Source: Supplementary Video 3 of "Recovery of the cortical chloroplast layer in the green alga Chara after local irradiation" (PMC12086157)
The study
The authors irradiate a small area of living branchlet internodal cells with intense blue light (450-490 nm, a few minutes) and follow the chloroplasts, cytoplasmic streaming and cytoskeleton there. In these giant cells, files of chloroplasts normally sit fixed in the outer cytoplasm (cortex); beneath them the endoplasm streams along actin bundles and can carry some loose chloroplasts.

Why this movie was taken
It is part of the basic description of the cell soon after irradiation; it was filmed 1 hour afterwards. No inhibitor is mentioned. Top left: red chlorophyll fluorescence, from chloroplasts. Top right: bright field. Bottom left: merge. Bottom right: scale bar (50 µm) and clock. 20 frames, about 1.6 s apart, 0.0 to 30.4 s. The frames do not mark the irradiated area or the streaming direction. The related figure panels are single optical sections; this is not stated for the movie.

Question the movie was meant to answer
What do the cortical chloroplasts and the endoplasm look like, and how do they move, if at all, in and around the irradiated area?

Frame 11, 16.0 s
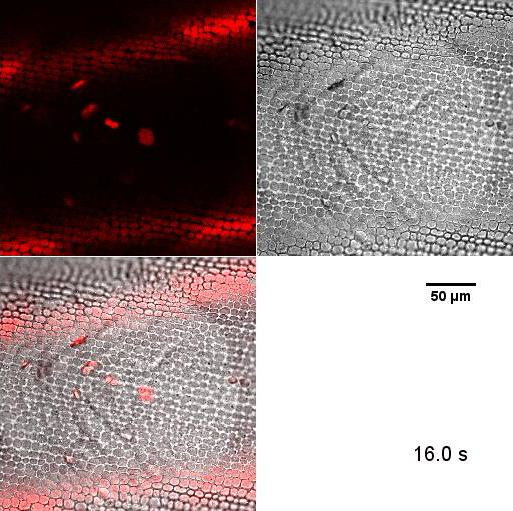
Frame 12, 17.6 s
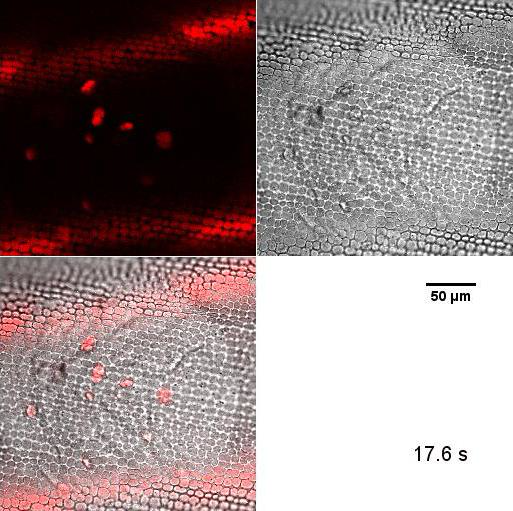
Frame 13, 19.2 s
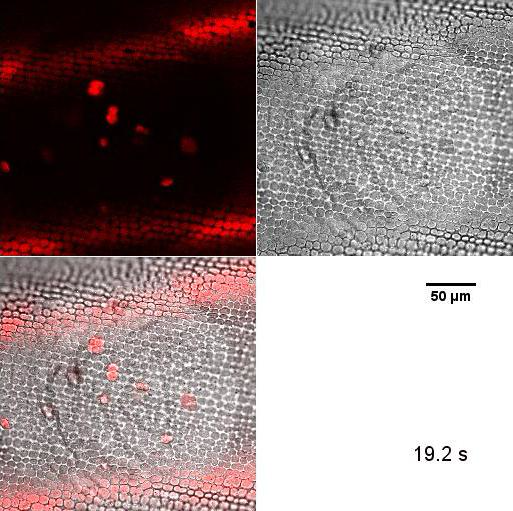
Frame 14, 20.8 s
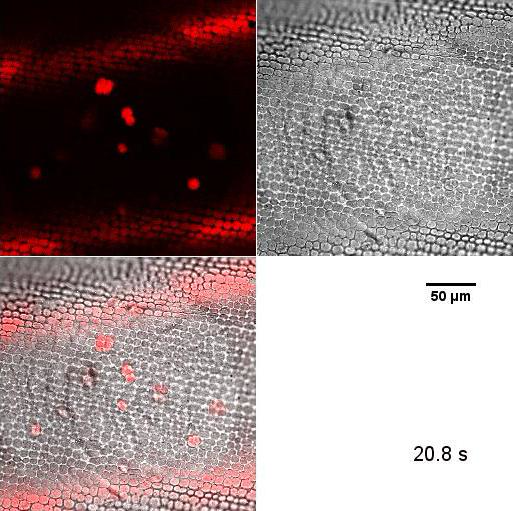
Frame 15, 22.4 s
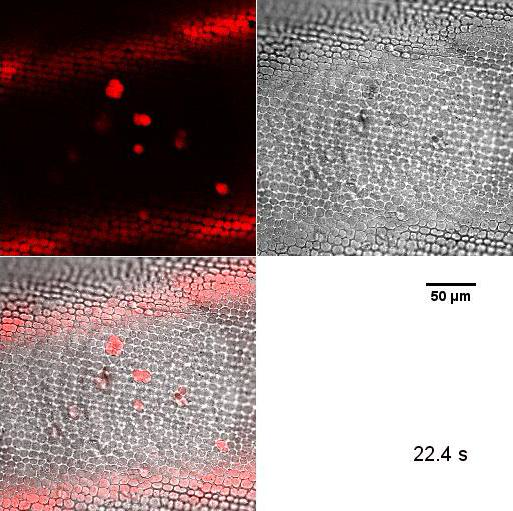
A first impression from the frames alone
A loose two-part chloroplast body seems to rotate steadily in one sense, faster than the visible shear around it would explain. Seen: from 16.0 to 27.2 s the long axis goes from oblique, through transverse, to along the flow (22.4 s), then oblique and transverse again (25.6 s). Read as one continuous turn, this is most of a revolution in about 11 s, roughly 25-30 degrees/s, with the side facing the lobed cluster lagging. Inference: passive rotation is about half the local shear. The cluster about 25 µm to one side moves only about 3-6 µm/s slower, and the companion on the other side moves at nearly the same speed for most of this time. In-plane shear of that size should give only about 5-10 degrees/s. An elongated body that crossed the dark zone earlier (3.2-11.2 s) kept its tilt within a few tens of degrees, so steady turning is not general. Established: chloroplasts freed into Characean cytoplasm can spin when actin filaments attached to them interact with myosin. Torque from attached actin, or from one side touching a working track, is therefore possible. The notes explain the turning by shear alone. Main weaknesses: 1.6 s sampling and a projected outline, so out-of-plane tumbling or shear in depth could look the same.

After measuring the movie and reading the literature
One loose chloroplast body turns while drifting through
In a light-damaged patch of one giant Chara cell, one of seven drifting chloroplast bodies measured appeared to turn about 300 degrees in 11 seconds, several times faster than sideways differences in flow would turn it, but what turned it was not tested, and rotating loose chloroplasts are already well known in these cells.

Three things cannot be tested in this movie: the sense of rotation (frames are 1.6 s apart), motion in depth (one plane, as far as known), and the cause (no labelled actin or inhibitor). The claim rests on 1 of 7 bodies measured, in one cell.

One hour after intense blue light, bleached cortical chloroplasts stay in place while red bodies drift past them. One two-part body, about 22 by 14 µm, is trackable in all eight frames 11-18. Its axis goes through 37, 71, 79, 110, 171, 241, 296 and 343 degrees if each step is taken the short way: about 27 deg/s, with 7 of 7 steps of one sign at three thresholds. It is not steady, 15 deg/s first and 36 later, and its outline is too symmetric to prove the sense.

The first reader's shear argument survives. Against its companion and the lobed cluster, the measured in-plane shear would turn the body at 1.4-3.8 deg/s on average and 7 at most. The turning needs about seven times the largest mean shear measured; 6 of 7 steps exceed even the largest single-step shear, 1 does not. But a free-shear fit is almost as good as a constant spin, so the pattern alone excludes nothing.

Other bodies are a mixed control. Three elongated or oval bodies average 2-3 deg/s with mixed sign. The front two-part body and the cluster make large irregular steps. A left body turned the other way at 16 deg/s for three steps. Tumbling is therefore common here and remains a rival, though the turning body keeps a nearly constant projected length.

A motor does not follow. Rim speed is below travel speed at every step, so rubbing against stationary chloroplasts could do it, although the two speeds correlate only weakly (0.35). Actin on the body is also possible. A clump at the neutral line in Video 1 turns at about 90 deg/s between opposite streams, where flow is an obvious cause.

The source paper already says many endoplasmic chloroplasts rotate actively owing to actin rings and shows such rings (Fig. 4I,J). For this stage it describes only slow passive flow (Fig. 2G-I; Fig. 12B; Supplementary Fig. 1). Active rotation in isolated droplets is also known (PMC4958633). What is left is one measured case in a fresh window, with cause unknown: a modest addition to a known kind of motion.

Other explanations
In-plane shear alone: about 5%. Needs about 7 times the measured mean shear. With |G|<=0.15/s the fit leaves 34 deg rms. Note that a free planar fit (25 deg) or free three-dimensional fit (22 deg) with |G| about 1/s is nearly as good as a constant spin (21 deg), so the angle pattern itself does not exclude shear turning; only the measured size of the shear does.
Depth shear or tumbling seen in projection: about 18%. For: neighbours flip, the body is thinner at frame 11 and dims at 17-18, other bodies show large irregular steps. Against: near-constant projected length in frames 12-18; a fit with depth gradient up to 4/s leaves 30 deg, though it assumes one constant gradient and the endoplasm here is uneven.
Sampling alias or back-and-forth turning: about 12%. 1.6 s steps; steps of 60-70 deg could be -110 to -120. Against: 7 of 7 of one sign at three thresholds. Two plastids sliding past each other: not excluded, low.

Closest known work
Nearest: PMC12086157 (source; opened by passages): same species, active rotation of endoplasmic chloroplasts explained by actin rings. What is left as new: one measured case, in a 1-hour window, faster than measured in-plane shear; cause untested.
PMC4958633 (opened, passages): cites Hayama & Tazawa 1980, active chloroplast rotation in isolated Chara droplets, reversibly inhibited by Ca2+; same motion, outside the cell.
PMC4690613 (opened, passages): velocity gradients in Nitella streaming; no chloroplast rotation in the passages read.
PMC12867714 (opened, passages): Chara myosin XI drives rotating actin rings in vitro; a possible torque, no chloroplast test.
Jarosch 1956 and Wasteneys et al. 1996: known only through the source's citations, not opened.

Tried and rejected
Registration to break the 180-degree ambiguity failed. Constant-shear fits in two and three dimensions fit poorly, but a constant spin is scarcely better than a free-shear fit, so my first argument that the body turns 'the reverse of' shear turning is withdrawn as a test. Video 2 registration gave inconsistent peaks. Clean rolling was tested as rim speed against travel speed: weak correlation, 0.35. General turning of loose bodies: rejected, mixed signs in most. The moment method recovered the visibly turning clump of Video 1.

